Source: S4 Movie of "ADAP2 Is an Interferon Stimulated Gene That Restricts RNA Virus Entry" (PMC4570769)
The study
The authors examine ADAP2, a GTPase-activating protein for the small GTPase Arf6 that binds membrane phosphoinositides. They express tagged ADAP2 in cultured human cells, follow where it goes, and test whether it affects infection by several RNA viruses.

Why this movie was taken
It is part of the description of ADAP2 in living cells, alongside markers of membrane compartments. U2OS cells were transfected with wild-type Rab34 fused to GFP (green) and ADAP2 fused to DsRed (red). Rab34 is a GTPase previously associated with macropinocytosis. Both proteins are overexpressed; no virus or drug is mentioned for this movie. Three panels show the same field: merged (left), GFP-Rab34 (middle), DsRed-ADAP2 (right). Overlap appears yellow to orange in the merge. Imaging began about 48 h after transfection, at 37°C, with one image every 10 min. No clock or scale bar is visible in the frames supplied, and the total duration is not stated for this movie.

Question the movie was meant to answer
Where are ADAP2 and Rab34 in the living cell, how do their distributions compare, and do they change over time?

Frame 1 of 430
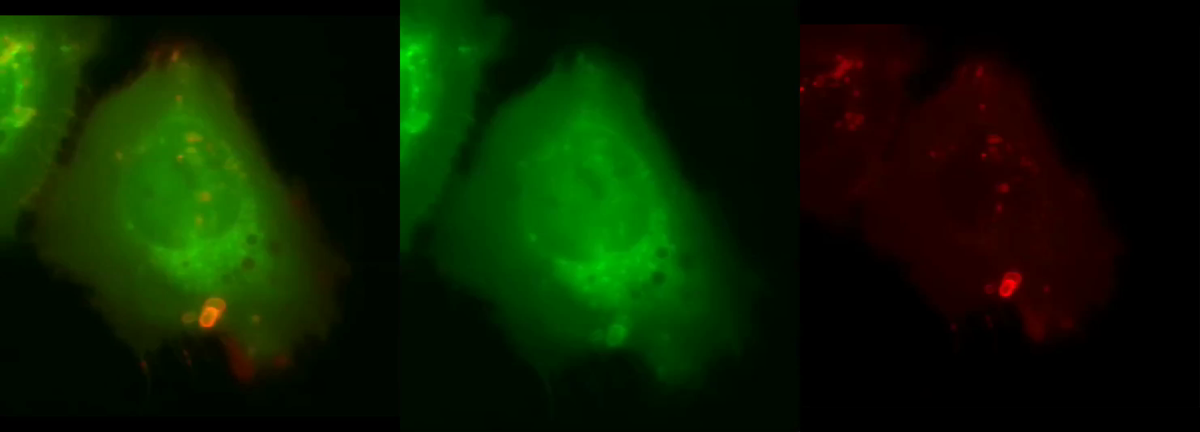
Two regulators of membrane traffic are being followed in a living U2OS cell. ADAP2 switches Arf6 off by stimulating its GTP hydrolysis, and its PH domains let it dock on phosphoinositide-rich membrane. Rab34 is known from other work at the Golgi and on macropinosomes, the large fluid-filled vesicles that form when actin-driven ruffles fold over and seal. The movie asks whether the two proteins share compartments, and whether that sharing changes as membranes form, move and mature.

At the start, each protein has a soluble pool and a membrane pool. GFP-Rab34 fills the cytoplasm and nucleus, partly an overexpression effect, and concentrates beside the nucleus in a patch that is probably Golgi. DsRed-ADAP2 is faint in the cytosol, scarcely marks that patch, and gathers on small puncta and at parts of the cell margin that may be ruffling. The clearest shared site is a pair of adjoining large vesicles near the cell edge: ADAP2 strongly outlines their limiting membranes, and Rab34 is there more weakly. Their size and hollow centres suit macropinosomes, though enlarged endosomes are possible and no fluid tracer shows uptake. Round vacuoles beside the Rab34 patch exclude GFP and lack an ADAP2 rim, so ADAP2 does not coat every large compartment.

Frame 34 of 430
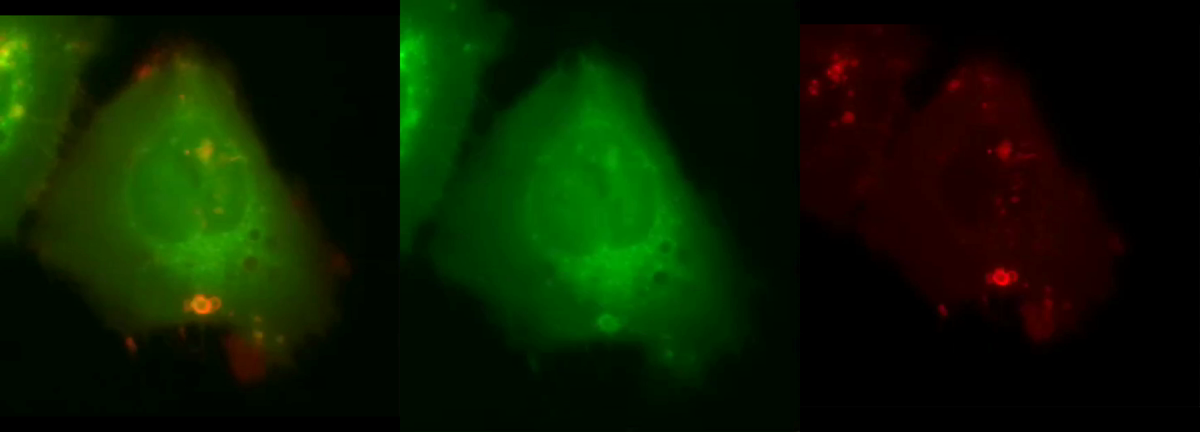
ADAP2 and Rab34 stay together on the large vesicles while those vesicles rearrange, so the shared coat appears to belong to a lasting compartment rather than a chance overlap. The adjoining pair near the cell edge has become a compact cluster: a bright central ring flanked by smaller ADAP2-rimmed vesicles, one of which may be the faint neighbour seen earlier. Rab34 now outlines the central vesicle more distinctly. The vesicles may have rotated, docked or partly fused, but images 10 min apart hide the path.

Smaller carriers also redistribute. Above the nucleus, double-labelled puncta give way to a brighter clump and a short streak, possibly a membrane tubule. New puncta carrying both proteins appear near the base of the lower protrusion, whereas the protrusion itself remains rich in ADAP2 and poor in Rab34. ADAP2 therefore also occupies surface membrane without Rab34 enrichment. The Rab34 patch and the uncoated vacuoles persist.

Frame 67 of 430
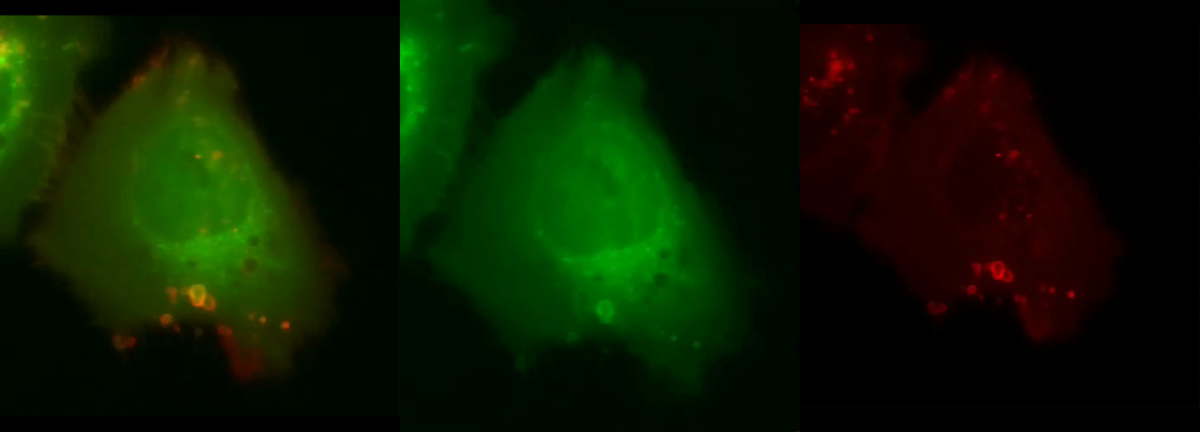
Near the lower cell margin, the coated compartments are spreading out and differing in their mix of ADAP2 and Rab34. The large central vesicle has shifted slightly inward, toward the Rab34 patch. Rab34 now outlines it as a clear ring while its ADAP2 rim is less dominant, so the balance on this membrane has moved toward Rab34. One companion remains attached as a separate, more ADAP2-rich ring, arguing against complete fusion, while other small ADAP2-positive vesicles lie apart along the margin. At the far margin, a short ADAP2 streak is replaced by small rings with little Rab34.

One explanation is that ADAP2 marks young, ruffle-derived vesicles and Rab34 accumulates as they mature inward; the order of recruitment was not seen. The change probably spans just one 10 min interval, so vesicle traffic is fast relative to sampling. Above the nucleus, the shared clump has shrunk to puncta and the streak is gone, through dispersal or movement out of focus. The protrusion stays ADAP2-rich.

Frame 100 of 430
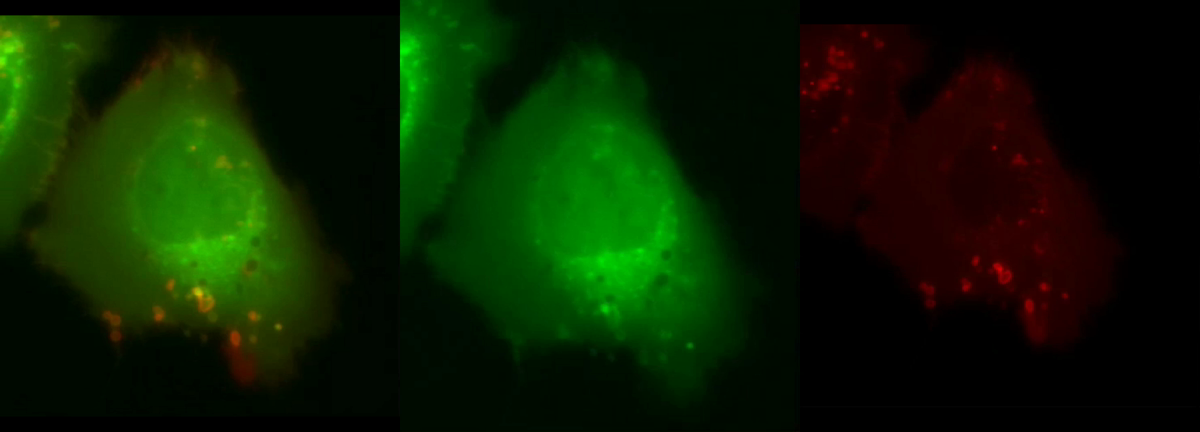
The central vesicle has lost its broad Rab34 outline, so this membrane is being remodelled rather than simply gaining Rab34. A compact, bright Rab34 clump that also carries ADAP2 now sits there, beside an ADAP2-rich ring with only faint Rab34, perhaps the former companion. The vesicle may have shrunk and divided, as macropinosomes do elsewhere when they lose fluid and shed tubules, but rearrangement or a focus shift could look similar. A small dark vacuole now lies just inward of the clump; whether it descends from the old vesicle is unknown.

ADAP2 also reaches a new compartment: the larger dark vacuole beside the Rab34 patch, with no more than a trace of it before, gains a faint partial ADAP2 rim without a distinct Rab34 outline. At the far margin, ADAP2-rimmed rings have regrouped into small vesicles, and a bright ADAP2 vesicle with little Rab34 appears at the base of the protrusion, possibly formed from that ADAP2-rich surface. The Rab34 patch looks more granular, but GFP also rises by about a fifth in the nucleus and neighbouring cell, so its brightening is not evidence of recruitment. All this fits within one 10 min step.

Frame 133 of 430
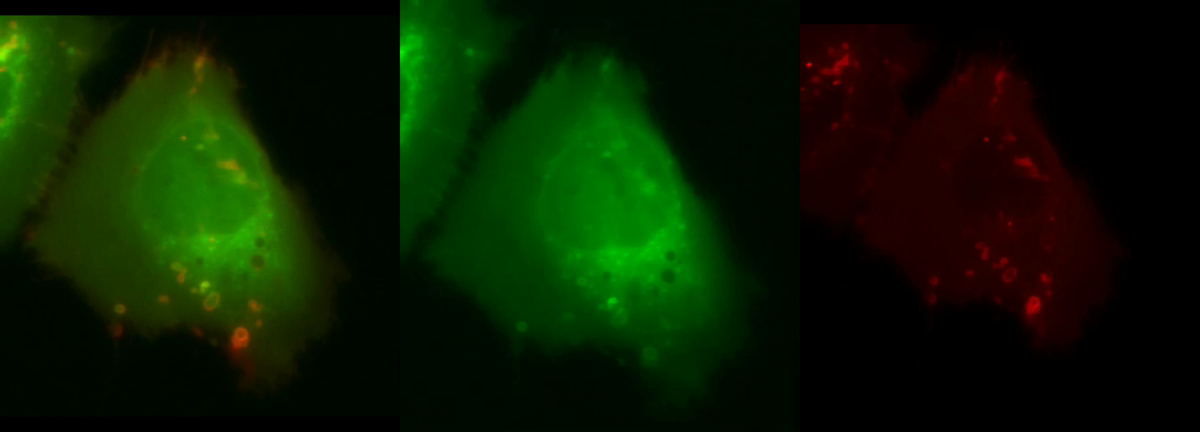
ADAP2-rich vesicles near the surface now also carry Rab34, which fits the idea that Rab34 joins after ADAP2. At the base of the protrusion, the bright ADAP2 vesicle is replaced by a larger, clear ADAP2 ring with a bright spot on its rim and a fainter Rab34 outline, while the protrusion beyond it loses part of its ADAP2. Ruffle membrane may have been internalised into this vesicle, though ADAP2 could instead have dissociated or the protrusion flattened. A small ring at the far margin, where Rab34 was scarce before, now shows both proteins. Since this spans one 10 min step, vesicle identity is not certain.

Deeper in, the Rab34-rich clump and its ADAP2-rich ring persist side by side, so the two remain distinct domains. Over the nuclear area, an elongated ADAP2 structure with some Rab34 appears, and ADAP2 puncta align inward from the upper margin, possibly along a tubule or cytoskeletal track. The Rab34 patch loosens. The larger dark vacuole beside it rounds up without growing and keeps a faint ADAP2 rim with a brighter spot on it, while the smaller one has no clear rim.

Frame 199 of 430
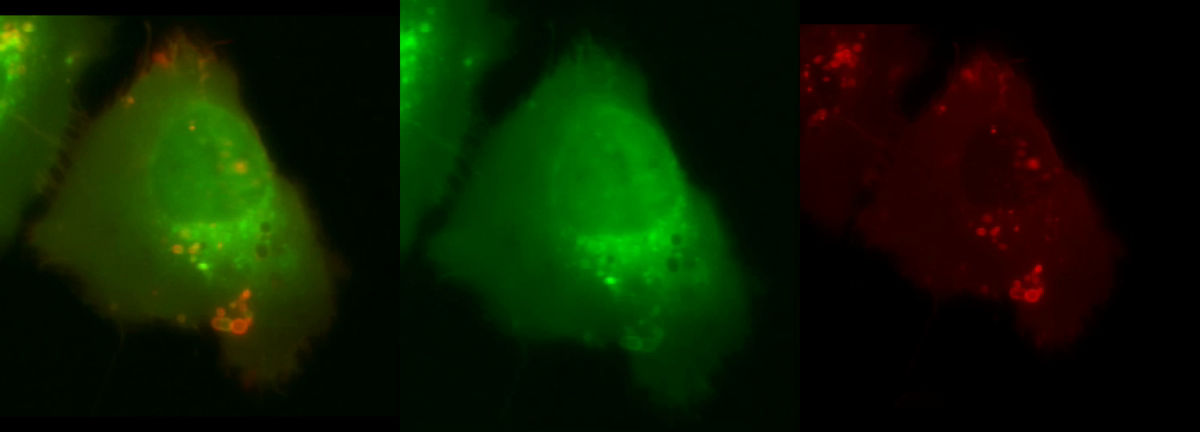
ADAP2-rich membrane at the base of the protrusion gives rise to, or is replaced by, a cluster of vesicles, the best evidence so far for surface-to-vesicle conversion. The single ADAP2 ring first gives way to a broad, solid, ragged-edged ADAP2 patch, with Rab34 mainly on one small ring at its side. As the patch forms, ADAP2 signal around this site roughly doubles while the protrusion beyond falls to the cytosolic level. About 10 min later, several adjoining ADAP2 rings occupy the same site; Rab34 is clearest on the one with less ADAP2. A ruffle may have gathered ADAP2 through phosphoinositides, then folded and sealed into macropinosomes that recruit Rab34 afterwards. Mere blurring of existing vesicles would not double the signal, but arriving vesicles could add to it; sealing itself was not caught.

Farther inward, the ADAP2-rich companion ring disappears from its former position. Small vesicles carrying both proteins gather against the Rab34 patch, beside a still Rab34-dominant clump. Inward transport with shrinkage or fission would explain this, though individual vesicles cannot be traced across the gap. The larger dark vacuole now shows a complete, faint ADAP2 rim, so ADAP2 binds it weakly; the smaller one still lacks a clear rim.

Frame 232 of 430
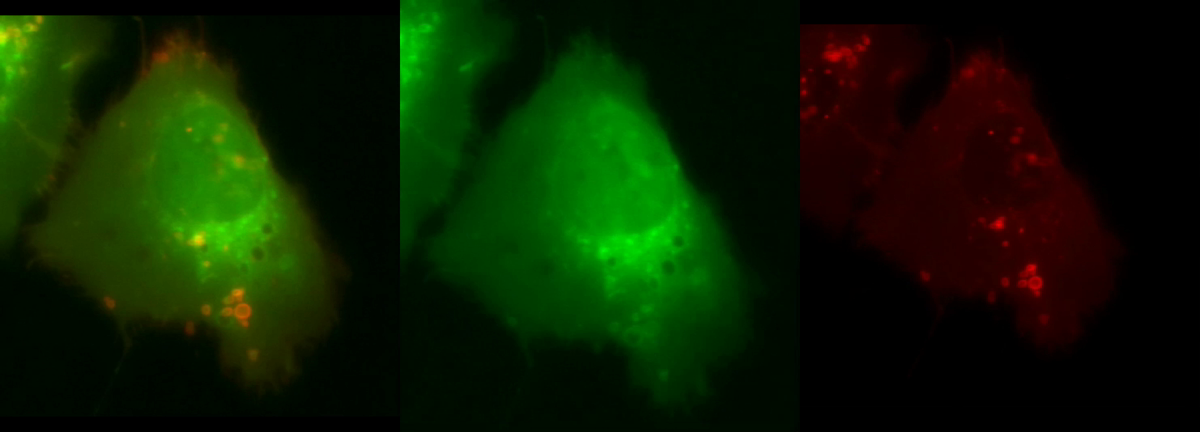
ADAP2 and Rab34 separate onto neighbouring membranes while the vesicle cluster at the base of the protrusion rearranges. The two adjoining ADAP2 rings are replaced by one rounder ADAP2 ring with weak Rab34, and directly beside it lies a slightly larger ring outlined by Rab34 with almost no ADAP2. The Rab34-richer vesicle seen before may have shed its ADAP2, as a maturing macropinosome might if its phosphoinositides changed, but it could also be a different vesicle. Smaller vesicles just inward and one in the protrusion carry both proteins, while other ADAP2 vesicles lie along the nearby margin. Fission, shrinkage or fresh uptake could each produce this mix. A new ADAP2 vesicle at the far margin has only faint Rab34.

Nearer the nucleus, the Rab34-dominant clump and scattered double-labelled vesicles give way to a compact spot rich in both proteins at the edge of the Rab34 patch. Inward clustering or fusion is possible, but this all fits within one 10 min step, so vesicle paths remain unseen. The dark vacuoles move slightly; the larger keeps its faint ADAP2 rim.

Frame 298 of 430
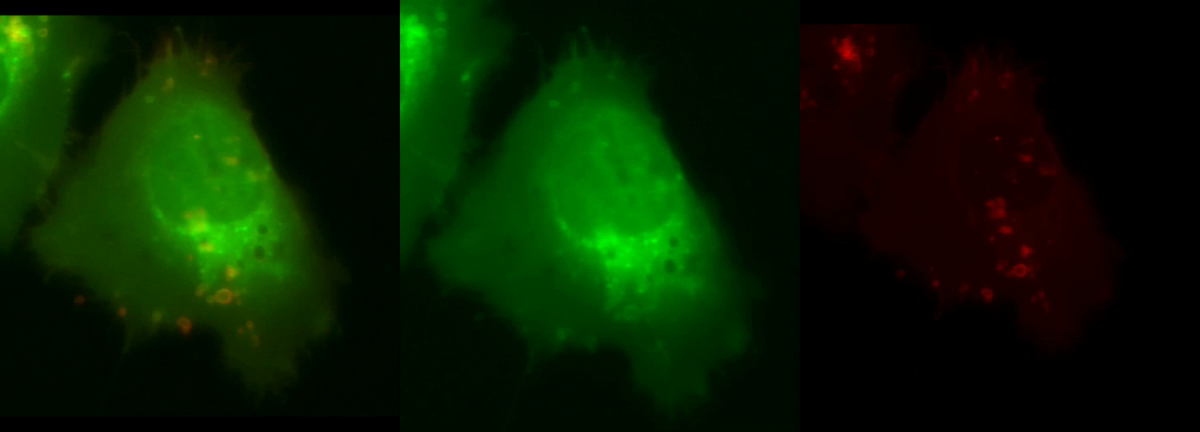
ADAP2 and Rab34 now share a chain of vesicles running from the base of the protrusion to the Rab34 patch, a distribution that fits inward endocytic traffic. The juxtanuclear spot rich in both proteins first spreads into a larger, elongated cluster along the nuclear edge, then loosens into several adjoining vesicles. Clustering there therefore looks transient, arguing against simple, lasting fusion. Meanwhile an ADAP2 ring that is probably the main one lies about two ring diameters away, closer to the nucleus and unchanged in size, so fission has not visibly shrunk it. Rab34 outlines it more clearly than before, and the neighbouring Rab34 ring that lacked ADAP2 is gone.

At the upper margin, diffuse ADAP2 patches give way to discrete vesicles, some with faint Rab34, another possible ruffle-to-vesicle conversion. Vesicles along the lower margin stay mostly ADAP2-rich, again making Rab34 enrichment stronger deeper in the cell. ADAP2 signal finally drops by up to a third in both cells, including the cytosol, while Rab34 stays bright and sharp; lower excitation or exposure explains this better than release from membranes or defocus. The faint ADAP2 rim on the larger dark vacuole becomes hard to see as well.

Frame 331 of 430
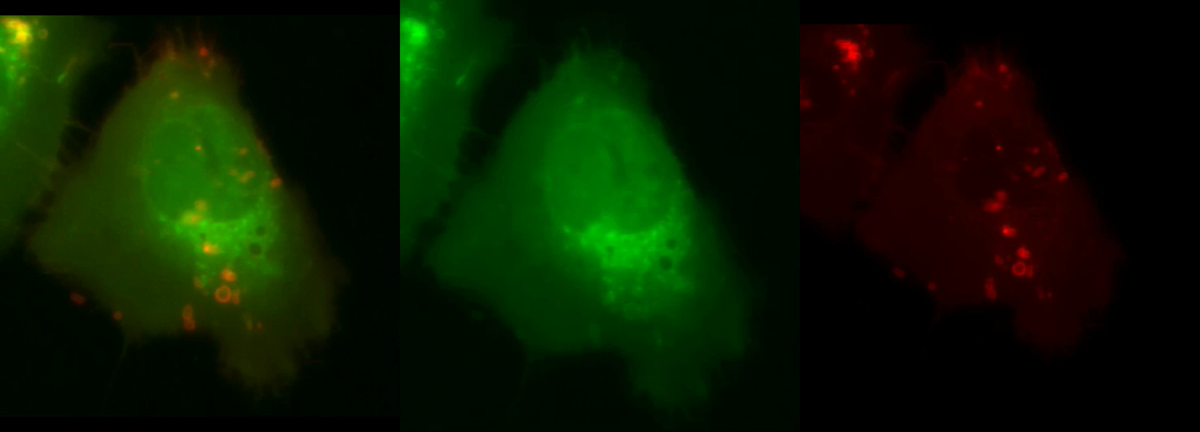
ADAP2 and Rab34 keep the same broad arrangement while individual vesicles are rearranged, so the shared compartment outlasts its local contacts. The main ADAP2 ring remains near its previous position, now rounder, with a bright vesicle close against it. Its Rab34 outline is weaker, but GFP also falls throughout the cell, so selective Rab34 loss cannot be inferred. At the lower margin, one ADAP2 ring is replaced by a pair of stacked vesicles with little Rab34, through division, docking or a new arrival. Beside the nucleus, the loose ADAP2 cluster becomes a few compact vesicles overlapping the Rab34 patch, and those further out stay along the same inward chain.

ADAP2 returns to its earlier level in both cells, including the cytosol. The dimming was therefore an acquisition change rather than bleaching, and the rise is not evidence of new membrane recruitment. The dark vacuoles persist, now with no clear ADAP2 rim even though the signal has recovered, so ADAP2's hold on the larger one is weak or varies with focus.

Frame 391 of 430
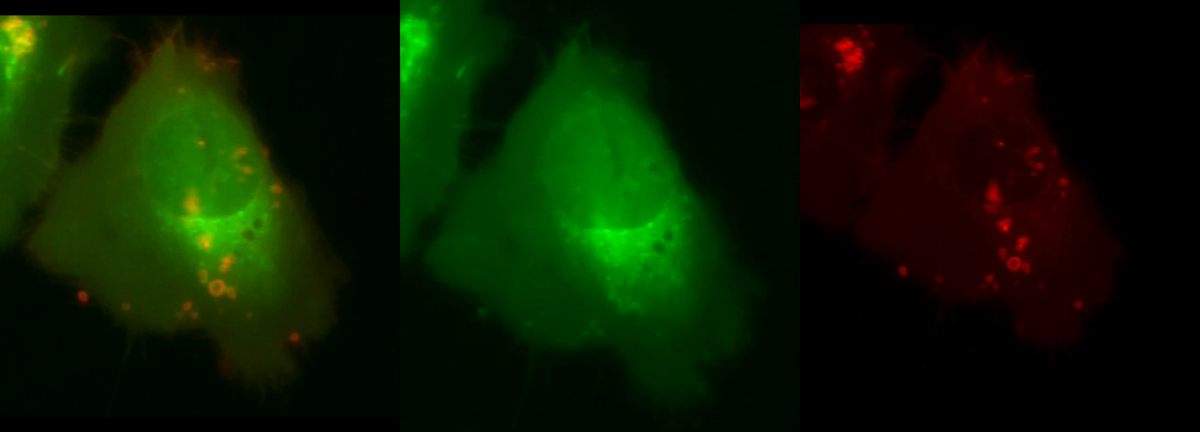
The Rab34-rich perinuclear compartment is packing more closely around the nucleus, while ADAP2-positive vesicles keep their longer chain toward the cell edge. Rab34 now forms a sharp crescent along the lower nuclear border, and the patch looks narrower and less open. The two dark vacuoles draw about a fifth closer together and approach the nucleus, so the organelles there probably moved as a group, perhaps pulled by microtubule motors. Some of the sharper border could be a focus change.

The juxtanuclear ADAP2 vesicles regroup into an elongated cluster that reaches over the nuclear edge, with hazy Rab34 there. The main ADAP2 ring persists and edges inward, its Rab34 still weak. This lasting imbalance argues against Rab34 simply building up as every vesicle matures.

At the surface, a distinct ADAP2 ring with faint Rab34 appears at the far margin, and an ADAP2 vesicle with little Rab34 beside the protrusion; uptake or lateral movement could supply them. Nearly all of this falls within one 10 min step.

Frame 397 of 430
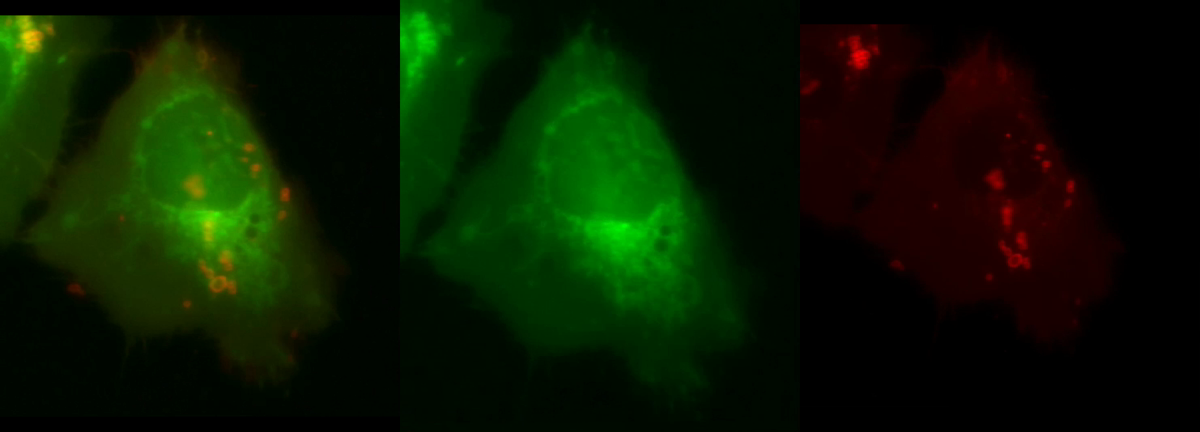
Rab34 now appears on a membrane network that ADAP2 does not share. A beaded Rab34 line follows most of the nuclear border, and thin strands with small swellings reach into the cytoplasm away from the main patch. This pattern suits the nuclear envelope and connected ER, perhaps holding overexpressed Rab34, though Golgi elements or tubules spread around the nucleus are possible. Such a broad change appeared within one 10 min step, so a focus shift revealing existing membrane is at least as likely as new recruitment. It also weakens part of my last reading: the crescent may have been this same border coming into view. The dark vacuoles, however, stay as close together as before, so their approach was real.

ADAP2 stays on vesicles. The juxtanuclear cluster separates into a compact group over the nucleus and an elongated one within the Rab34 patch, while the main ring persists among closely adjoining small rings, without a distinct Rab34 outline. The far-margin ring becomes a flattened patch and the vesicle beside the protrusion is lost, by collapse, movement or defocus.

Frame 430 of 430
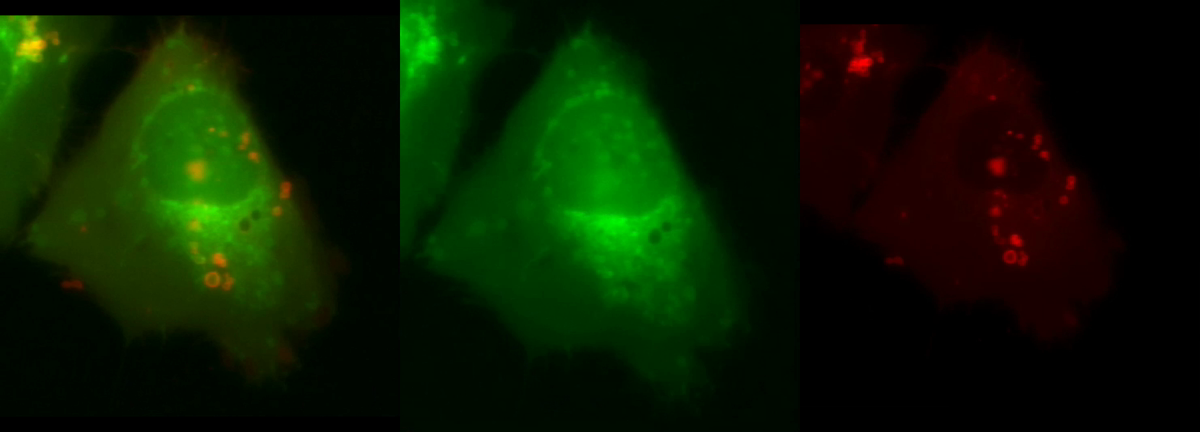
The Rab34 network resolves into separate elements while ADAP2 stays on its own vesicles. The beaded Rab34 line still borders much of the nucleus, but it is now broken into short segments and dots, and the thin strands toward the cell's side are replaced by a few faint round spots. That weakens my nuclear envelope/ER reading, since a continuous membrane should not fragment this way, and favours Golgi elements or tubules and vesicles, though focus may contribute.

ADAP2's elongated cluster within the Rab34 patch becomes a string of small vesicles, while the group over the nucleus rounds up. The main ring keeps its size but has fewer companions, consistent with continued docking, separation or fission, all within one 10 min step. The nuclear border, vacuoles and main ring shift together away from the lower margin, so the ring's movement need not be transport toward the nucleus. The larger dark vacuole again has a thin ADAP2 rim; the smaller does not.

Overall, ADAP2 and Rab34 overlap on a changing subset of probable macropinosomes: ADAP2 extends to surface membrane and weakly to one dark vacuole, and Rab34 to its perinuclear compartment. No fixed order of recruitment was established.

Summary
ADAP2, which switches off Arf6, occupies ruffle-like surface membrane and vesicles in this U2OS cell. Rab34 has a large soluble pool and concentrates beside the nucleus, probably at the Golgi. The two meet on large hollow vesicles that are probably macropinosomes. At the start (frame 1), ADAP2 strongly rims an adjoining pair near the margin, with weaker Rab34. By frame 100 that pair has given way to a Rab34-rich clump and scattered ADAP2 rings. Around frames 133–199, ADAP2 leaves the protrusion while a solid ADAP2 patch at its base (frame 166) is replaced by clustered rings, suggesting uptake. At frame 232 a Rab34 ring almost without ADAP2 lies beside an ADAP2 ring with weak Rab34. That ADAP2 ring, probably the same one, keeps its size to frame 430. It nears the nucleus by frame 298, then mostly moves along with it. A vesicle chain reaches the Rab34 patch by frame 298. Late on, Rab34 borders the nucleus without ADAP2.

The 430 frames hold 14 different images, so the movie spans 130 min at the stated 10 min spacing. A companion movie with the same stated spacing carries time stamps 7 min apart, so the true duration is uncertain. Paths between images are unseen.

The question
The movie answers this partly. Location is clear: ADAP2 lies on vesicles, surface membrane and weakly in the cytosol, whereas Rab34 is cytosolic, nuclear, perinuclear and on some vesicles. They share large vesicles in frames 1, 34 and 67, and smaller ones in frames 100 and 232. Overlap is incomplete: the protrusion is ADAP2-rich (frames 1, 100), one ring is nearly Rab34-only (frame 232), and the nuclear border is Rab34-rich (frames 397, 430). Distributions change throughout, with vesicles rearranging. The main ring shows no rising Rab34 trend from frame 265 to 430. The movie does not establish recruitment order or fusion, or confirm that these are macropinosomes, because sampling is slow, focus varies, both proteins are overexpressed and no fluid tracer is used.

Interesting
1. In the neighbouring cell, scattered ADAP2 vesicles (frames 1, 100) give way to a compact cluster rich in both proteins (frames 331, 430). Rab34 promotes perinuclear clustering of lysosomes through RILP in other work (PMC4893818), so it might gather these vesicles too. Clustering is clear in the part of the cell in view; its cause is uncertain. Test with Rab34 or RILP depletion and microtubule disruption.

2. The protrusion loses its ADAP2 enrichment, falling from about 1.8 times the cytosol to the same level, as a patch and then ringed vesicles appear at its base (frames 100–199). Ruffle membrane may carry ADAP2 inward, perhaps with Arf6 inactivation. In a companion movie of ADAP2 alone, a solid ADAP2 mass also gives way to a hollow ring that matches a round vesicle in transmitted light. Confidence is moderate, since flattening or dissociation could contribute. Test with second-scale imaging, fluorescent dextran, phosphoinositide probes and a GAP-dead ADAP2.

3. The larger of two dark vacuoles beside the Rab34 patch starts without ADAP2, gains a faint rim by frame 100, keeps it to about frame 265 and shows it again at frame 430; the smaller never shows a clear one. ADAP2 may be sensing a change in that vacuole's phosphoinositides. The rim is weak but repeatable; its cause and the vacuoles' identity are unknown, and focus may hide it at times. Test with neutral-lipid dye, LAMP1 and phosphoinositide probes.

